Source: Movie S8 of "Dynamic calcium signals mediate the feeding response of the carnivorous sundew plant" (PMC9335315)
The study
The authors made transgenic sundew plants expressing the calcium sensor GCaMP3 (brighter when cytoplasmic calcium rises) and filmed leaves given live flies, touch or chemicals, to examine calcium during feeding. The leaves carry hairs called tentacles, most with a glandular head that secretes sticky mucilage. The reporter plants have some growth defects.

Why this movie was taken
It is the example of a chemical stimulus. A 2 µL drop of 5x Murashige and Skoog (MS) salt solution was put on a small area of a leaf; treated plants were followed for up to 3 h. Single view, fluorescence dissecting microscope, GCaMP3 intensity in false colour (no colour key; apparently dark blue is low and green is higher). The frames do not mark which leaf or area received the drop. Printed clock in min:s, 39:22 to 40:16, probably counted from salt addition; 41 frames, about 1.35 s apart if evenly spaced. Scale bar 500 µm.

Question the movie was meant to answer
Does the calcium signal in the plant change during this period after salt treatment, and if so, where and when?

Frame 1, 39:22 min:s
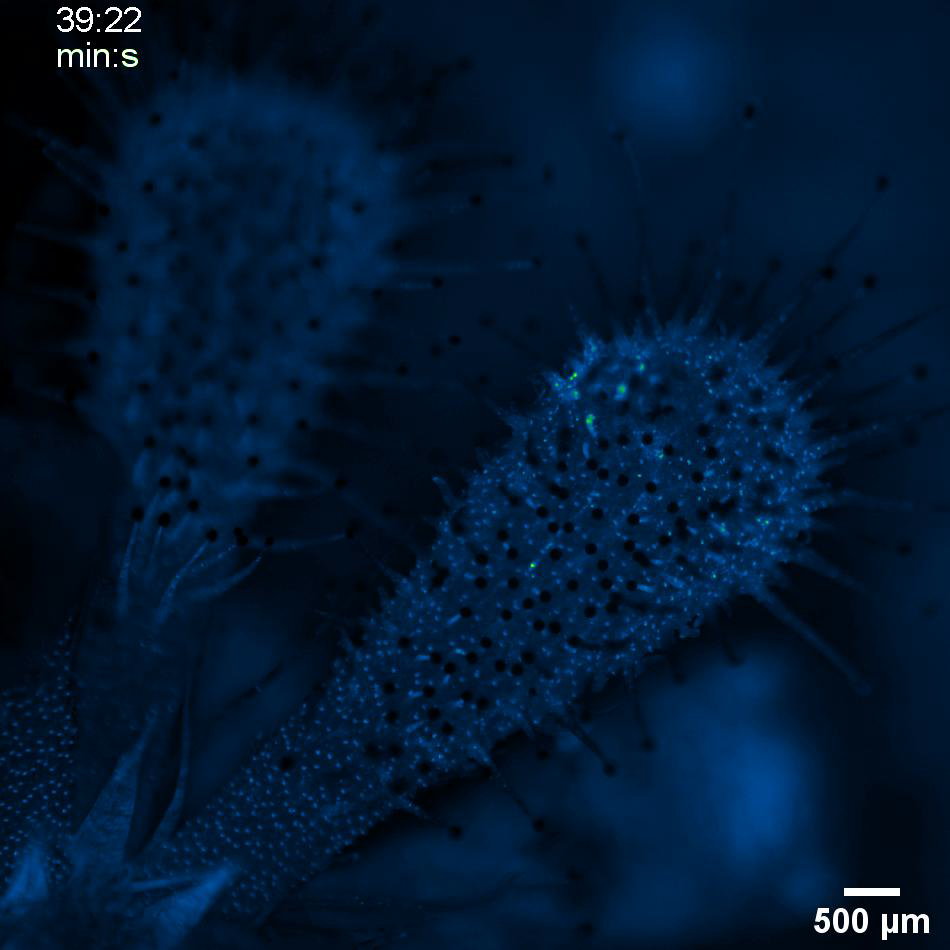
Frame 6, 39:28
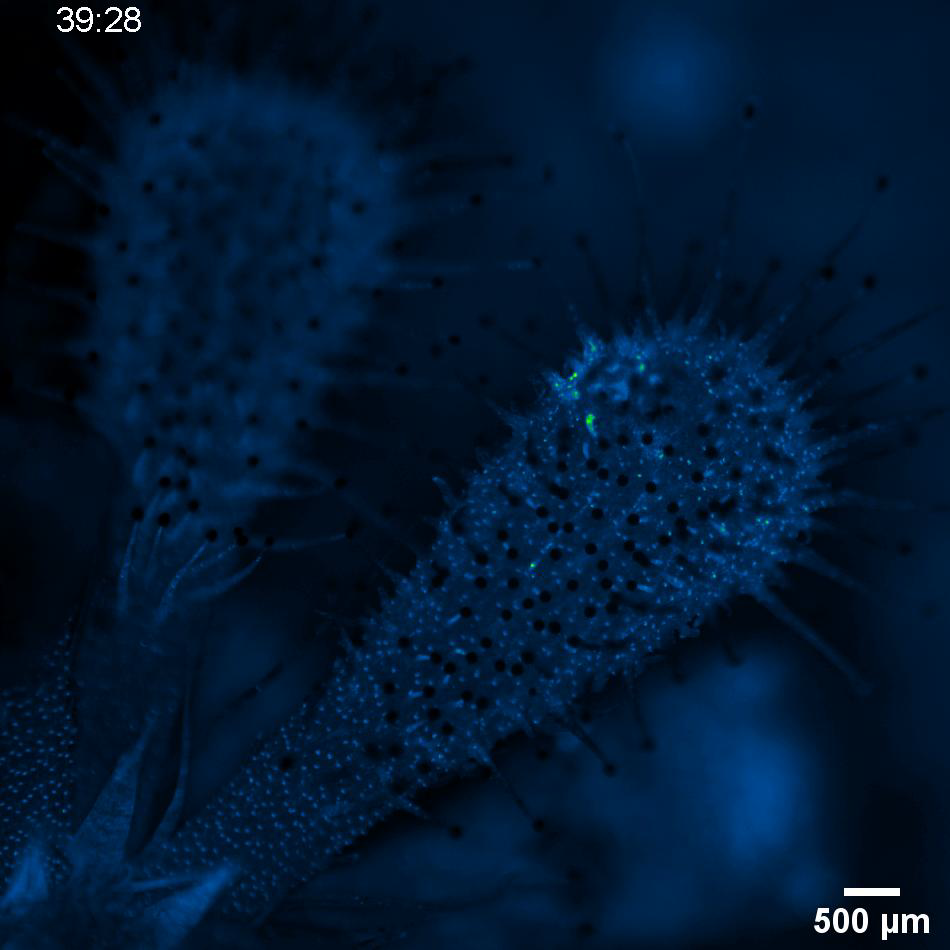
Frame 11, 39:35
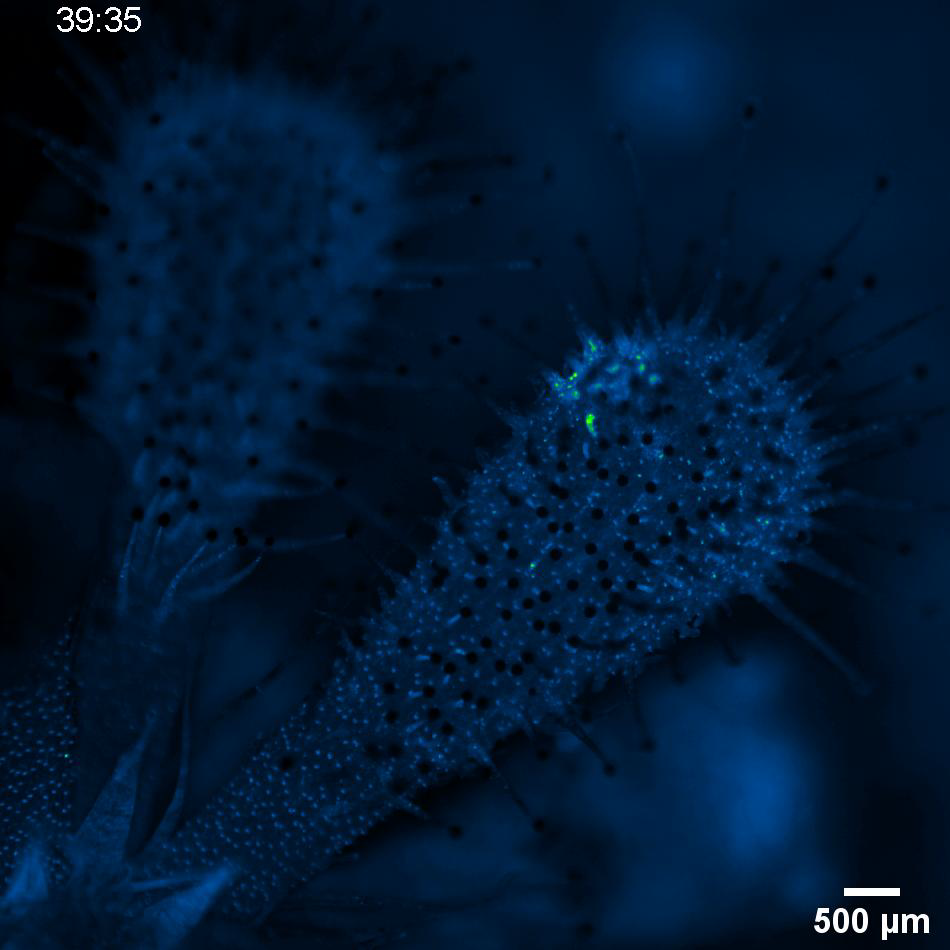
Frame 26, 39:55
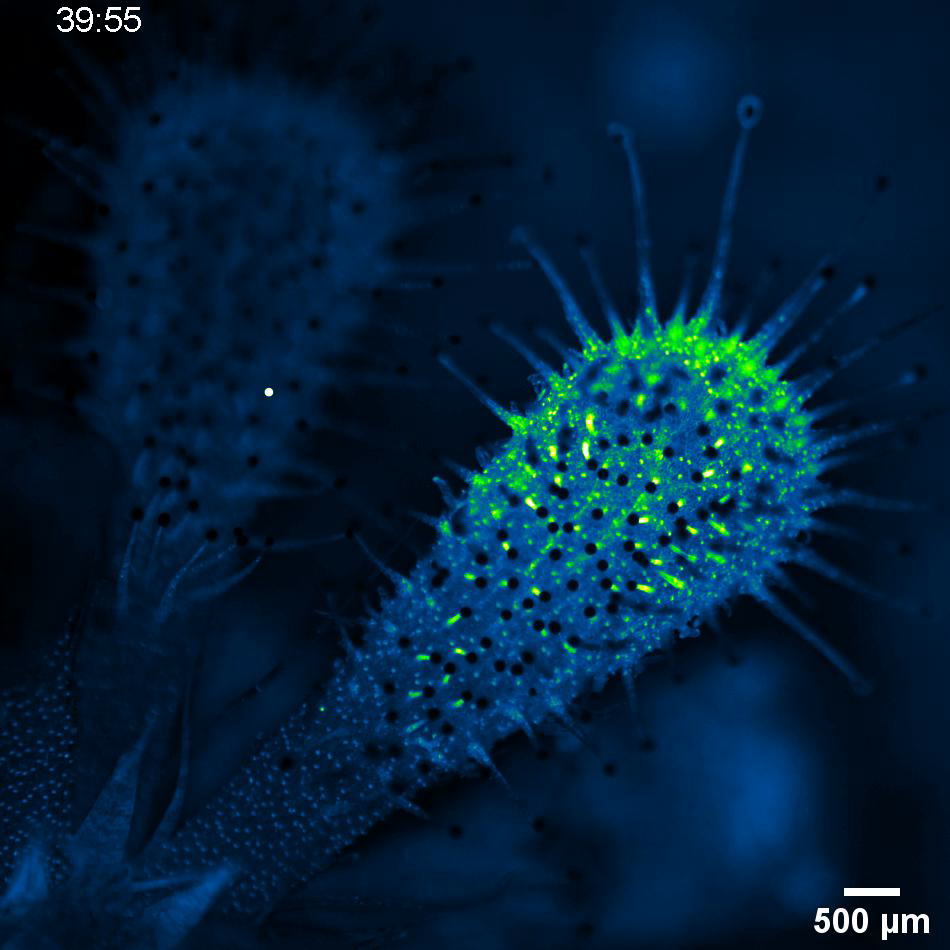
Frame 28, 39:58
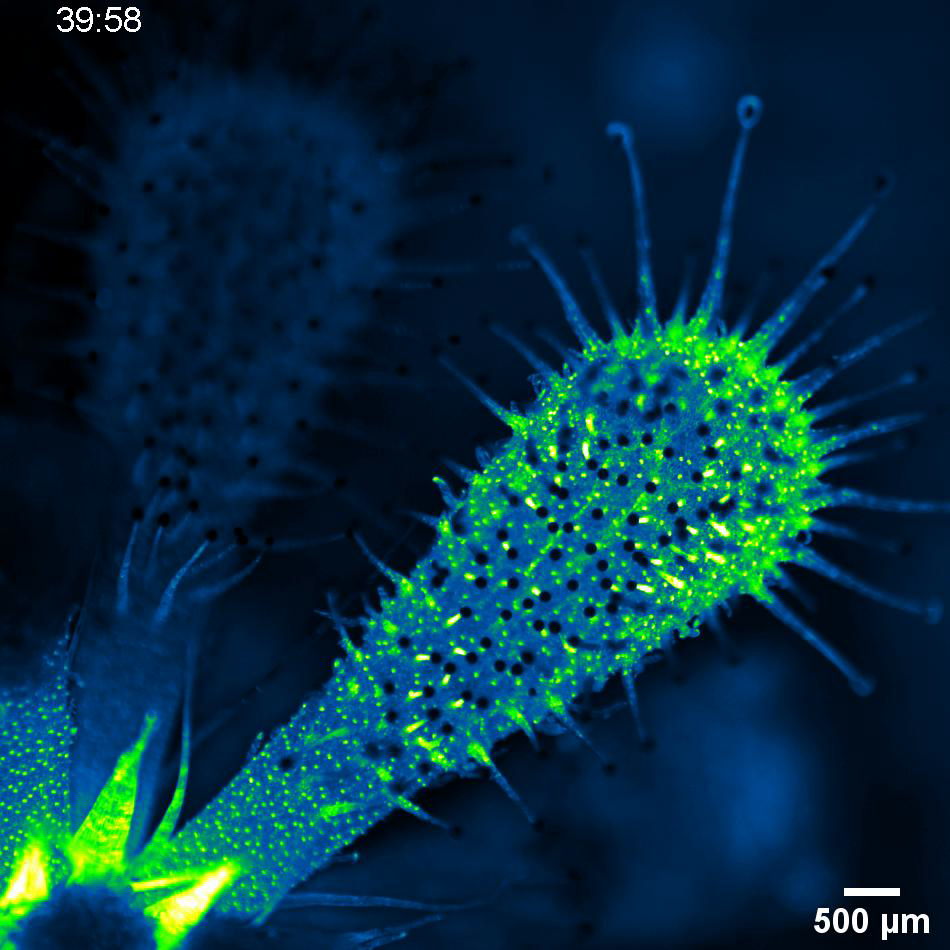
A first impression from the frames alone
A slow local calcium ramp precedes the all-or-none wave and ends at its origin. Seen: the cluster creeps upward from 39:22 to 39:53 without spreading. It then rises abruptly at 39:54, a second elongated structure lights beside the first, and most of the blade is high at 39:55. Inference: this resembles a generator or receptor potential reaching a firing threshold, with a small group of cells acting as an initiation site about 39 min after probable salt addition. The ramp may be the local chemical or osmotic response and the wave a separate excitable event. A single event cannot distinguish a trigger from coincidence.

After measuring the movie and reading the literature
Slow local calcium rise precedes salt-triggered leaf wave
In one filmed sundew leaf given a drop of salt solution, calcium signal in a patch about 1 mm wide at or beside the drop climbed slowly for at least half a minute, and a fast calcium wave then began in or at the edge of that patch; whether the slow rise caused the wave is untested.

First, what could not be tested: the trigger idea rests on one wave in one leaf (1 of 1 salt movie). The earlier minutes, the other salt leaves, the water controls and any voltage record are not among the published files, and the tests of a simple calcium threshold that could be run came out against it.

The slow rise itself is real. Over the 24 frames before the wave, the signal in a patch about 1.1 mm across rose by about half (index 48 to 74) while other parts of the leaf stayed at 34. Five of six bright spots in the patch rose and one stayed flat. Tissue moved no more than 0.05 pixel.

The paper's figure supplies the drop outline, on the same part of the tip. Only about half of the rising area lies inside my transferred outline, and 45% of the outlined area rises.

The wave began in this patch or at its edge: 0.1 to 0.4 mm from its centre, including a fit that ignored the rising pixels. Most origin estimates lie just above the drop outline, and the front was already about 2 mm wide in its first frame. The neighbouring tentacle that lit at 39:54 had been flat; it belongs to the front, not to the build-up.

Did the build-up trigger the wave? Four of five rising spots were slowing and one was speeding up; that one was the most advanced in the first wave frame, but other rising spots did not clearly lead two nearby structures that had not risen. Light touch raised many tentacle pixels strongly without a wave (1 of 1 movie), and tentacles near flies rose 1.7 to 1.9-fold without a fast wave (2 of 2). Blade cells may differ. The salt could equally produce the rise and the wave separately. A drying drop as the whole cause is unlikely, since adjacent spots behaved differently and five of six fell below their pre-wave level afterwards.

The source reports waves in four of five salt-treated leaves but not the slow rise; its only panel of this experiment is Fig. 1G, and the SI Appendix adds no further description. The nearest known result is Venus flytrap hairs, where calcium stays local below threshold and spreads above it. Ammonium salt gives sundew tentacles lasting depolarisation with action potentials. In Arabidopsis, salt waves began away from the treated site. What is left as new is a single salt example in a sundew: an unreported case of a familiar kind, cause unknown.

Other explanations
1. Common cause without a causal link: salt makes local calcium creep up and independently triggers the wave (damage, osmotic collapse, released amino acids or pressure). Explains shared place and absence of whole-patch acceleration. About 40%, slightly ahead of the trigger reading. Separating test (earlier ramps without waves) cannot be run: only 32 s precede the wave.
2. Drying or thinning drop changing optics. For: several ramping elements look blurred; 39 min uncovered; the mask was selected on rise. Against: no shift, sharp tentacle A also ramps and one blurred spot stays flat, 5 of 6 cluster boxes end below their pre-wave level. The exception is tentacle A. About 10% as main cause; a minor share is possible.
3. Local injury of salted cells. Methods say extended high salt was detrimental. Ramping elements joined and recovered from the wave, so were not dead. It is a form of rival 1 or of the trigger reading and gets no separate share.
4. Spontaneous activity that happened to lie at the origin. Ramp covers 4% of the leaf, but the drop could fix both places, so this is not proof of cause. About 5%.
5. pH or autofluorescence change in salted cells; no ratiometric control. About 5%; not testable here.
Remaining share is unassigned.

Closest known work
NEAREST: PMC8857258 (opened by passages), Dionaea GCaMP6f: sub-threshold bending gives calcium confined to the trigger-hair podium, above threshold it self-propagates over the trap; authors propose 'seed Ca2+' reaching a threshold. Same: local calcium before a spreading wave at one site. Differs: touch, a known sensory hair, fast.
PMC10181276 (opened by passages), Drosera capensis: NH4Cl gives lasting depolarisation and action potentials in tentacle heads. Same: slow local chemical response before spikes. Differs: voltage only, no leaf-wide wave.
PMC9586480 (opened by passages), Arabidopsis: salt gave no local calcium wave and its systemic waves began at varying places along veins, not at the application site. Contrasts with this one leaf.
PMC9663552 (opened by passages), Mimosa: localised touch calcium and propagating wound signals; no slow chemical ramp in passages read.
PMC9740574 (opened by passages): tentacle movement, no calcium.
PMC9335315: source, opened.
LEFT AS NEW: one example, in a sundew leaf after salt, of a roughly 1 mm patch with at least 32 s of slow calcium rise at the place where a systemic wave starts. The threshold idea itself is not new.

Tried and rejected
Drift, bleaching, gain change and saturation as causes of the ramp. Origin biased by bright ramp pixels: refitted without them, moved to the ramp's upper part but stayed within it. Smooth acceleration of the whole patch into the wave: not found. Clean phase lead of every ramping element: not found. Universal local calcium threshold: measured evidence against in S3, S4, S6. S2's large median step is read as fly placement, from frames. Searches were exhausted. Not run because the data are not published: pre-39:22 frames, other salt leaves, controls, voltage.

